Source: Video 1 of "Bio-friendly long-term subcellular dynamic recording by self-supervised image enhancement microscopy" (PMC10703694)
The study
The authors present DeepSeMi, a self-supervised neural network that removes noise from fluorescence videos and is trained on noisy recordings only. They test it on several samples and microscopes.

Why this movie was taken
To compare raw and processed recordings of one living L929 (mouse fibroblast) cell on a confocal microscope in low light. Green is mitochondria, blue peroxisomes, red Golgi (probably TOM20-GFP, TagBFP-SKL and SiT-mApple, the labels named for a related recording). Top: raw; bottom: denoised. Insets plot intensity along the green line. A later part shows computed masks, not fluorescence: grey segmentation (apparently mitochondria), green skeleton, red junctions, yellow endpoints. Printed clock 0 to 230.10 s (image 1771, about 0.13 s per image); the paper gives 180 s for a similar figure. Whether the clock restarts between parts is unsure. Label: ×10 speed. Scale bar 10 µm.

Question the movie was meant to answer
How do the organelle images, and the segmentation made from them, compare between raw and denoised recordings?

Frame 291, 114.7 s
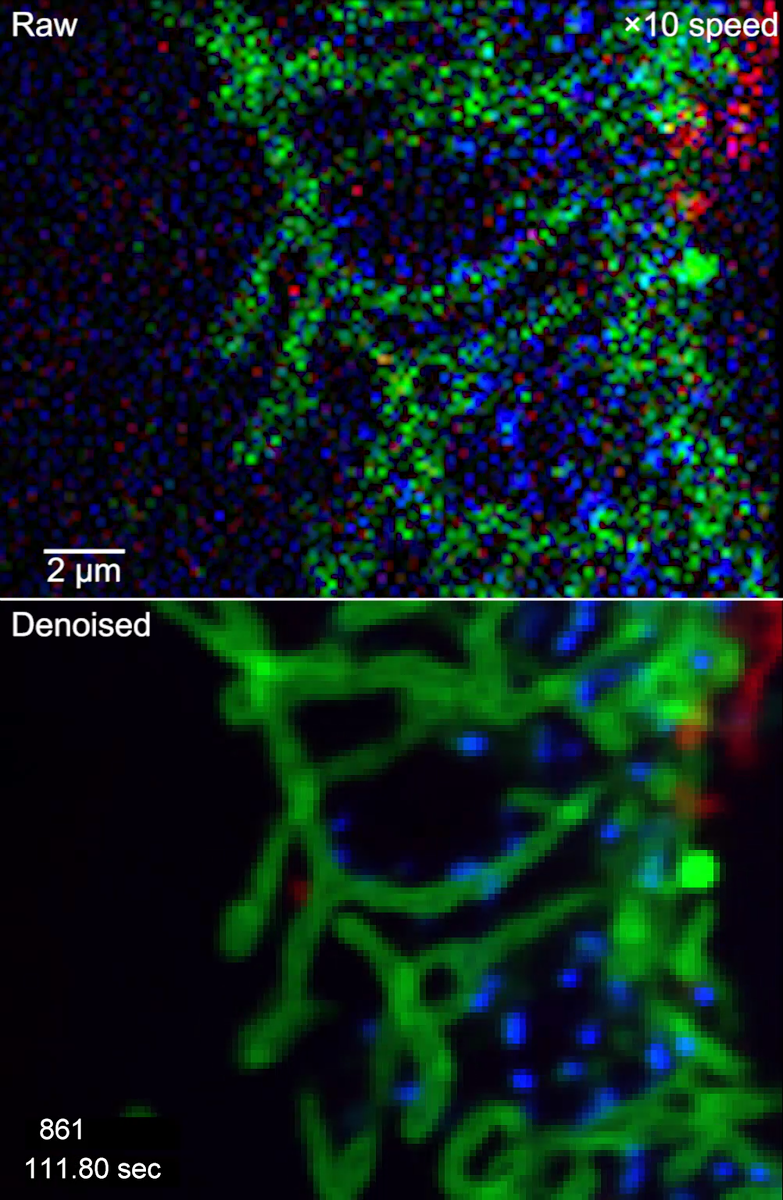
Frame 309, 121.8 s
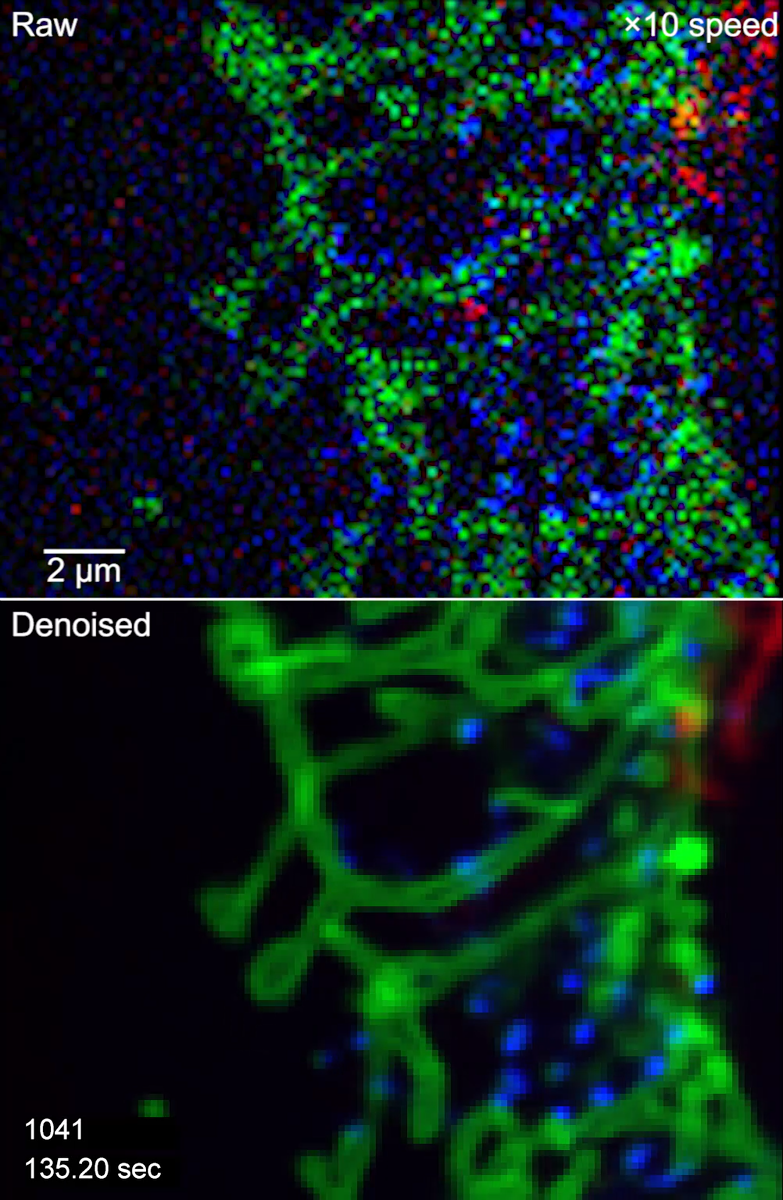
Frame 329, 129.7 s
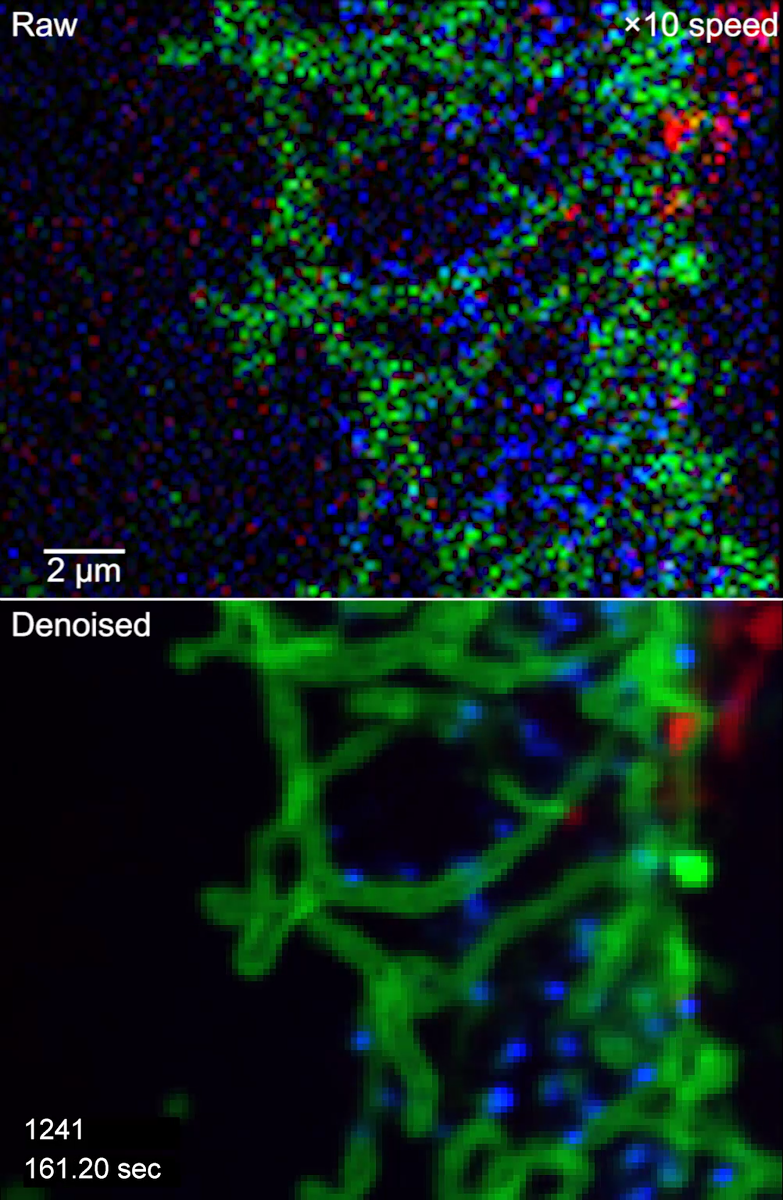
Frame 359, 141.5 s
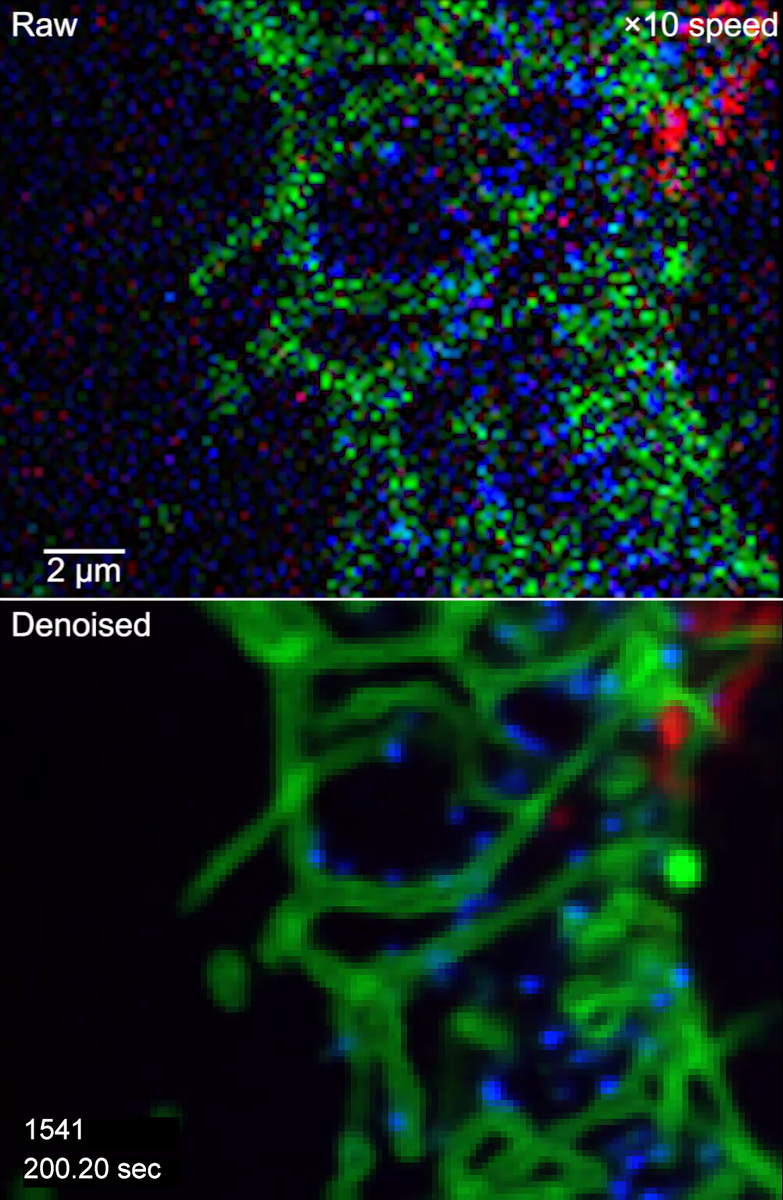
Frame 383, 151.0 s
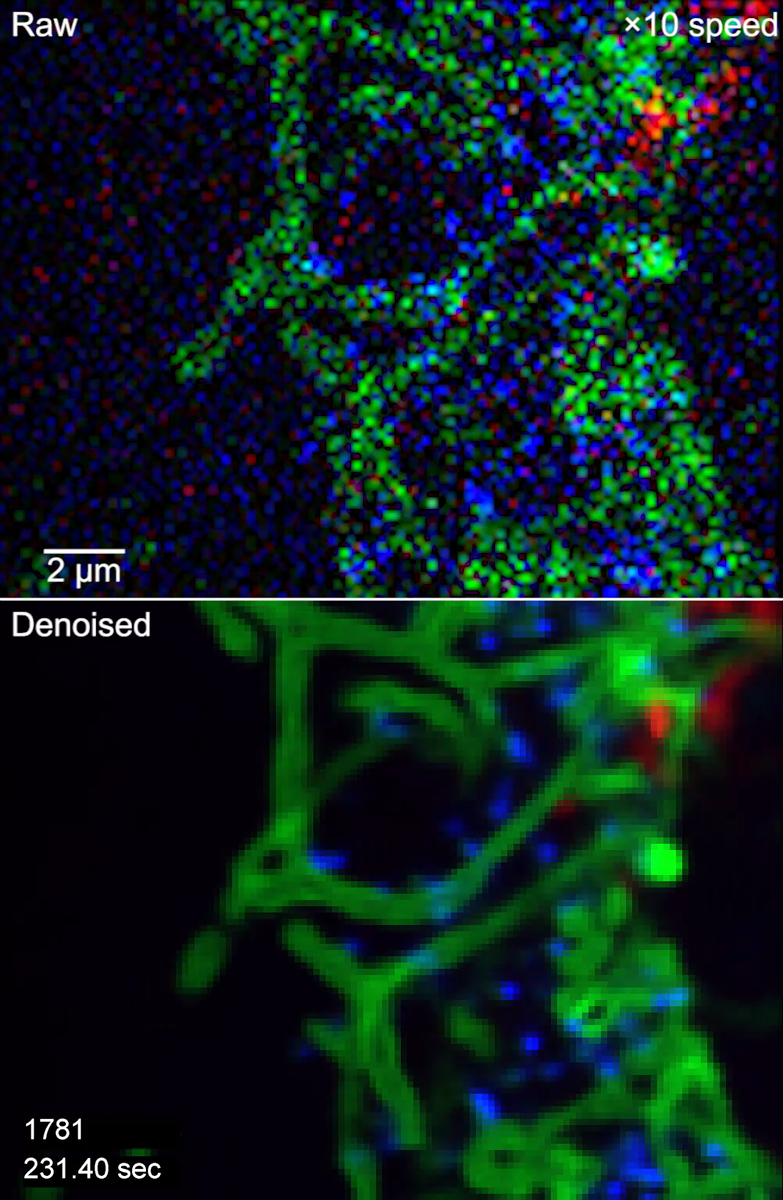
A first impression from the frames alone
A Golgi-marker punctum runs inward in steps, then stalls beside a mitochondrion short of the Golgi. Seen: one punctum makes three inward runs with pauses (about 13 µm in total, last run at least 1 µm/s). It then stays next to the same mitochondrial tubule for about 90 s, although Golgi-labelled membrane is only a few µm away. Inference: the movement suggests a motor-driven carrier or endosome. The stall could be a traffic pause, loss of the track, or capture by a mitochondrial contact. In other cells, Golgi-derived vesicles are known to gather at mitochondrial division sites. The background does not mention this carrier.

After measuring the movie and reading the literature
Golgi-labelled speck runs inward, then pauses near Golgi
In one mouse fibroblast, one small Golgi-labelled speck ran about 12 µm toward the cell centre in three bursts and then sat beside a mitochondrion for about 91 seconds until the recording ended, most likely a pause in normal stop-and-go transport, although its cause was not tested.

What cannot be settled comes first: this is one punctum in one cell, with no motor, endosome or contact marker, no perturbation and no full-rate raw images, so why it stops is untested.

The movement itself is there. The red punctum leaves the area outside the outer mitochondria, runs about 4 µm to the mitochondrial junction, waits about 23 s, moves about 2 µm, waits about 13 s, and travels about 6 µm at roughly 1.2 µm/s to the flank of a tubule. It stays there for 91 s, until the segment ends, with an RMS radius of 0.24 µm, 2.3-2.5 µm from bright Golgi. Times follow the printed clock; the paper's 180 s for 1,800 frames would make them about a quarter shorter. Raw red supports the pause positions (z 5.7-12.2, random about zero), but is weak in run 1 (1.25) and unchecked in run 3. Single identity through the smeared runs is therefore inferred. A probable earlier outward excursion shows the history was not simply inward.

Is the stall a capture? The punctum partly follows the tubule (detrended r 0.53) at a steady 0.49 ± 0.07 µm, and 14 of 17 peroxisomes and a Golgi blob do not share this movement, which favours capture. Against it, 2 of 17 peroxisomes and a green blob do share it, only 3 of 5 tubule cuts match, and the punctum ranges over 0.88 µm along the tubule axis. The tubule never moved away, so the first reader's refuting test was not put to work. Proximity means little: 67-71% of random points lie within 0.3 µm of mitochondrial signal. A second punctum nearby stays within about 1 µm for about 100 s. Across the field, 37 of 583 tracks of at least 13 s lasted at least 90 s, a minority in imperfect tracking.

Stop-and-go transport of a SiT-positive carrier remains the best explanation (about 75%). Bursts of inward endosome motion linked by pauses are known (PMC3167862), pauses can dominate travel (PMC12937800), and one sialyltransferase occurs in puncta outside the Golgi (PMC7949161). Golgi-derived PI4P vesicles contact mitochondria and division sites (PMC10095118), but no division was seen here.

The figures showing this label set that could be opened (1, 3, 6), Fig. 5 and the passages read do not describe the event. Supplementary Fig. 19h,i, cited for vesicle fission with this video, was not available. The other movies opened cannot test it.

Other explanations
1. Capture by a mitochondrial contact (about 15%). The first reader's decisive test is not really met either way: the tubule moved sideways by only about 0.16 µm SD and never moved away. FOR: sideways position follows the adjacent tubule (r 0.91-0.93; detrended 0.53, exceeded by none of 55 circular shifts, though these are autocorrelated); steady 0.49 ± 0.07 µm spacing. 14 of 17 peroxisomes and the Golgi blob (0.11) do not share this movement. AGAINST: 2 of 17 peroxisomes do (0.46 about 1 µm away; 0.59 about 2 µm away, this one also 0.65 with the tubule), and so does a green blob (0.42), so a local region moves together, not only punctum and tubule. Only 3 of 5 tubule cuts match (-1.2, 0, +0.6 µm; not -0.6 or +1.2 µm, perhaps because of side branches). The punctum ranges over 0.88 µm along the tubule axis, and the hook beside it at arrival is gone by about frame 364. No division of the tubule was seen at the punctum by eye.
2. Several puncta in turn (about 6%). FOR: 1.3 s sampling, smear, weak or missing raw support during runs. AGAINST: disappearances match appearances, no leftover spot.
3. Denoiser invention (under 2%): raw z 5.7-12.2 at pauses. It may still shape the smear in runs.
4. Arrest by actin, ER contact, microtubule end or crossing: not separable from the best explanation and included in it.

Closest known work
Nearest: PMC3167862 (passages opened): Rab5 early endosomes switch between runs and stationary pauses; long inward movement comes in dynein-dependent bursts linked by pauses. Same: inward bursts with pauses. Differs: Rab5 label, 28 frames/s, other cells. Left as new: only one example with a SiT-type Golgi marker, and its pause beside a mitochondrion.
PMC12937800 (passages opened): pauses can take up to 80% of a cargo's travel time. Same: pause-dominated travel. Differs: no Golgi marker at mitochondria in the passages read.
PMC7949161 (passages opened): the sialyltransferase ST3GAL4 occurs in peripheral non-Golgi puncta, dependent on Rab11; ST6GAL1 is mainly Golgi. Same: a sialyltransferase outside the Golgi. Differs: immunofluorescence in HeLa; that SiT-mApple behaves alike is inference.
PMC10095118 (passages opened): 31% of Golgi PI4P vesicles on mitochondria, 5% at division sites; association means contact over 10 s. Same: Golgi-linked vesicle beside a mitochondrion for over 10 s. Differs: PI4P reporter, SIM; no division seen here.
PMC10887169 and PMC10662051: abstracts only.

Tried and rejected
Undetrended correlation (r 0.91) as proof of tethering: rejected, since 15 of 17 peroxisomes (0.54-0.93) and the Golgi blob (0.70) also correlate through slow trends. Some peroxisome tracks drift by over 2 µm and may have switched spots, which weakens the 2 of 17 count in both directions. First gated tracker lost run 3; replaced by unlinked spot lists and a stall tracker. Whole-field dwell counts kept only as a guide. Supplementary Video 3 seen by eye only; red not separable from WGA.

